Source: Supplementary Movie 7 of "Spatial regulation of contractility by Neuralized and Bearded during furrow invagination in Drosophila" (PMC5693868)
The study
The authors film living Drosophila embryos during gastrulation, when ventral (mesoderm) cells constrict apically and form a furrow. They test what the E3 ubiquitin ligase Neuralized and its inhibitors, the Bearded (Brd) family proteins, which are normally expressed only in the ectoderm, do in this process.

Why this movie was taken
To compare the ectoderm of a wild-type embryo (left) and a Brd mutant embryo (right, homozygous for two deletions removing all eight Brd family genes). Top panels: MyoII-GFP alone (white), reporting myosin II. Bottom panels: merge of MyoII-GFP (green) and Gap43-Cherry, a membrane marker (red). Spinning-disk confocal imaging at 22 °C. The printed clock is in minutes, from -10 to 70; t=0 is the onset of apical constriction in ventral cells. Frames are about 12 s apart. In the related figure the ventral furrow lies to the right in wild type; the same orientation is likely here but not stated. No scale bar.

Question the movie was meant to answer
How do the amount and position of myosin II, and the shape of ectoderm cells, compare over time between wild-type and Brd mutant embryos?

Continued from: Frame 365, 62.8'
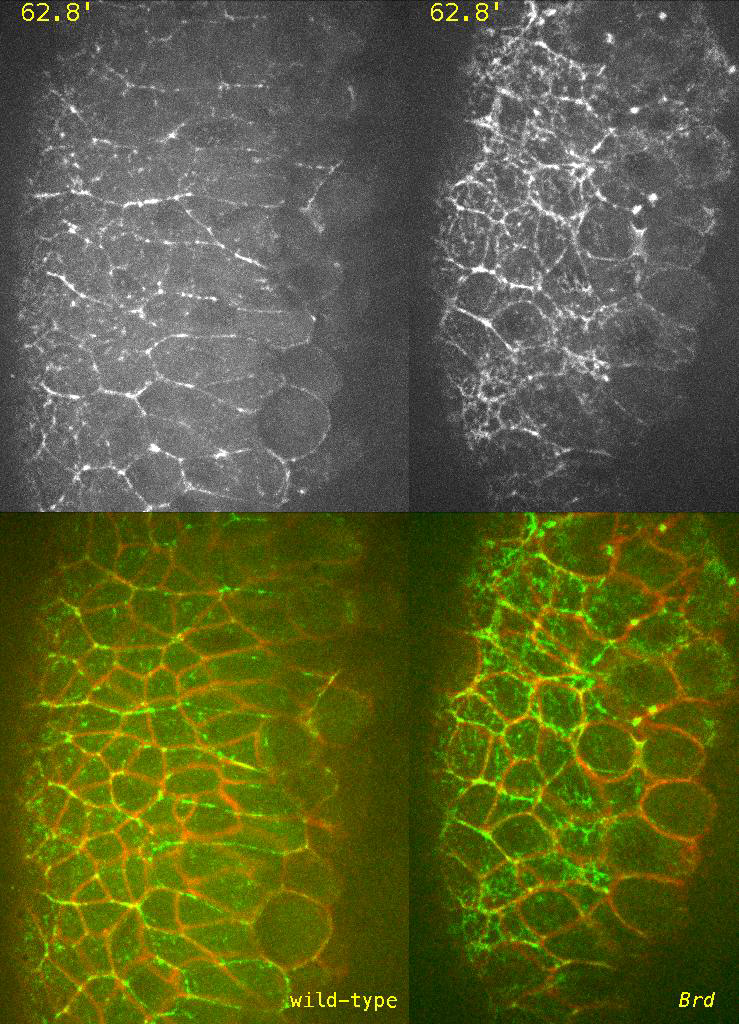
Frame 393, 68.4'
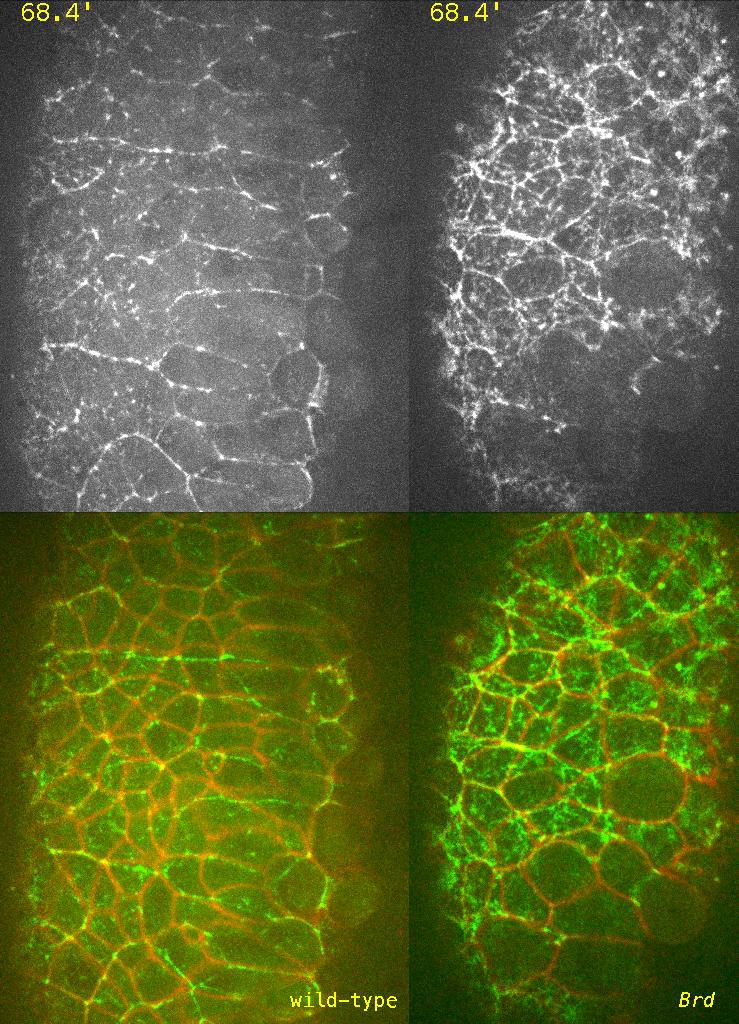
The mutant's ventral ectoderm cells are resuming medial contractility after division. The two daughters flanking the closing ring at 62.8 minutes lose their bright rounded outlines by about 65 minutes, become polygonal, and by 66.6 to 68.4 they and their neighbours carry branched MyoII-GFP networks across apices that had been nearly myosin-free. In other work, mitotic entry suppresses medial apical myosin; its return here suggests that division only interrupts the activity released by Neuralized. A tilt bringing more apical surface into focus could add to the effect. Farther along the same margin, other cells swell, round up and stay myosin-poor, so mitotic entry is probably staggered.

In wild type, the large round marginal cell builds myosin on its outer cortex by 66.6 minutes, which narrows by 68.4 to a short band between two smaller profiles, probably dorsal and ventral daughters. This undercuts my suggestion that division orientation distinguishes the genotypes. Wild-type ectoderm otherwise keeps myosin mainly on contacts, now only weakly polarized, without comparable medial networks.

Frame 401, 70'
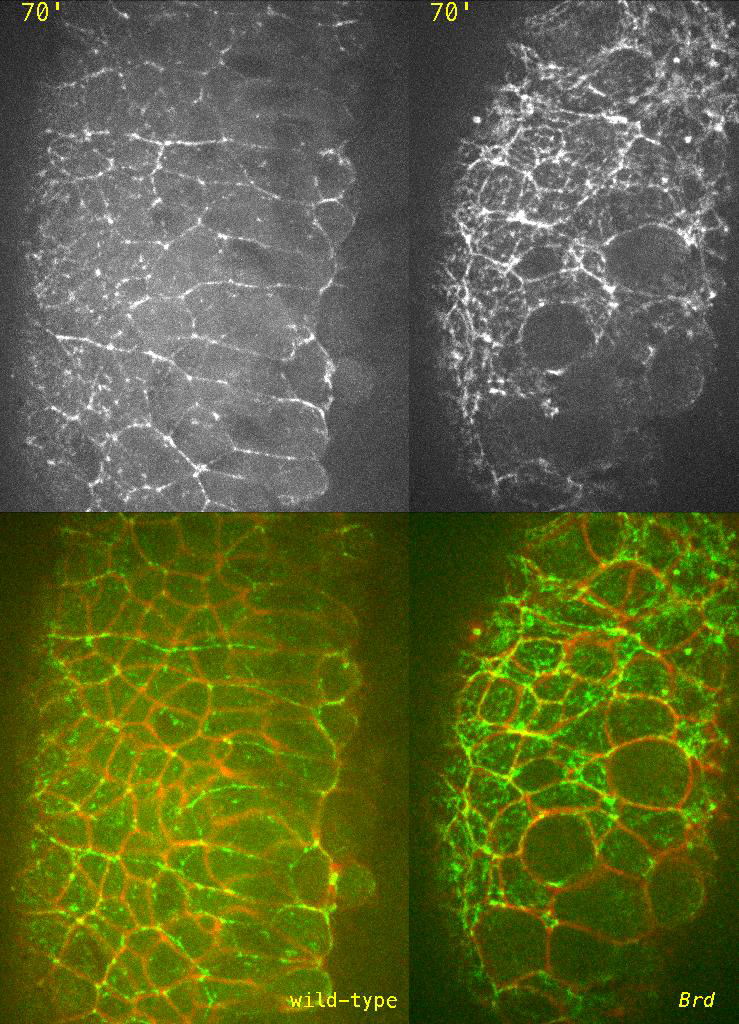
The mutant ectoderm ends the movie still combining strong contractility with staggered mitotic rounding. A large ventral cell becomes more circular between 68.4 and 70 minutes, and MyoII-GFP gathers along its border while its centre stays nearly free of assembled myosin. It is probably rounding for mitosis, as cortical tension rises and medial myosin is suppressed, though no furrow forms. Beside another round cell, a small apex tightens inside a bright myosin ring, and a line of myosin-rich contacts strengthens obliquely across several cells, so small contractile apices persist among weak, large ones.

In wild type, the myosin band between the presumed marginal daughters compacts, as expected for a closing cytokinetic ring. Myosin along the ventral margin becomes more continuous. Dorsally, shortened cables remain among cells that have lost most of their stretch, so junctional polarity is much weaker than at its peak.

By the end, therefore, mutant myosin is more abundant, both medially and on contacts, whereas wild-type myosin is mostly junctional and only weakly polarized. This supports Brd restraining Neuralized-dependent contractility in the ectoderm, although one embryo per genotype cannot show the molecular link.

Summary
Apical myosin II shapes these epithelia: medial networks shrink cell surfaces, while junctional myosin tensions or shortens contacts. Until about t=0, MyoII-GFP was diffuse and cells polygonal in both embryos. Foci then assembled, mostly ventrally, and by 7 to 10 minutes formed strands parallel to the presumed furrow as ectoderm cells beside them were drawn out. By 15 to 19 minutes the contractile zone was leaving view in wild type, probably as mesoderm folded inward, while the mutant band loosened later.

From about 19 minutes, wild-type ectoderm built myosin on contacts between anterior and posterior neighbours, with long cables by 27 to 29, and from 25 to 60 minutes it lengthened along the embryo's axis by 1 to 2% per minute, as in germband extension, though I could trace no complete neighbour exchange. Mutant ectoderm instead spread medial clusters across its apices, becoming broadly contractile by 35 to 38 minutes, with myosin on contacts in many directions. From about 41 to 52 minutes, a strip of tiny, myosin-filled apices appeared along its ventral margin, probably constricted mesoderm resurfacing as the furrow unfolded. Cells divided along the wild-type ventral margin from about 48 minutes and in mutant ventral ectoderm from about 58. At 70 minutes, small myosin-rich mutant apices sat beside large, rounded, myosin-poor cells.

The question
The movie answers this clearly in description, but only partly in mechanism. Early myosin and ectoderm stretching are broadly similar: at 9.6 and 15.4 minutes both ectoderms elongate toward the furrow, although mutant cells carry more scattered medial clusters at 9.6. The lasting difference appears from about 28.8 minutes. By 38, medial myosin covers about four times as much of the apex interior in the mutant, while its contacts carry no more than wild type; a junctional excess appears only after about 45. Wild-type myosin is strongly polarized at 38 but only weakly by 70. Cells of both genotypes lose their stretch, sooner in the mutant, where apices become uneven and the tissue lengthens less. This supports Brd proteins restraining ectodermal contractility. With one embryo per genotype, different viewing angles and no Neuralized manipulation, the movie cannot show that Neuralized is responsible.

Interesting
First, strong ectodermal contractility appears nearly half an hour after mesodermal myosin, although the Brd genes are absent throughout. It follows by about ten minutes the time when wild-type ectoderm begins loading its junctions, so a shared upstream Rho1 signal may be limiting, or Neuralized level may be. I am fairly sure of the delay, not the cause. Imaging tagged Neuralized and a Rho1 sensor, then expressing Neuralized earlier in mutants, would test this.

Second, large mutant cells lack medial myosin while rounding, and a dividing pair appears to regain it by 68.4 minutes. Mitosis may override the released activity, letting neighbours stretch rounding cells and making apices uneven. I am moderately sure, since tilt could contribute. A histone marker, and blocking mitosis with a *string* mutation, would test it.

Third, the mutant mesoderm probably returns to the surface after ectodermal medial myosin has spread, still constricted and full of myosin. The furrow may therefore fail because contractile ectoderm pulls it open, not because mesoderm loses its myosin. In other work, Bearded mutants unfold their mesoderm (PMC7054018), and raised ectodermal contractility disrupts furrow formation (PMC9081377). I am fairly sure of the unfolding, though this side view shows only its edge, and unsure of the cause. Lowering myosin activity only in mutant ectoderm, or laser-cutting it before 40 minutes while measuring furrow depth, would test this.

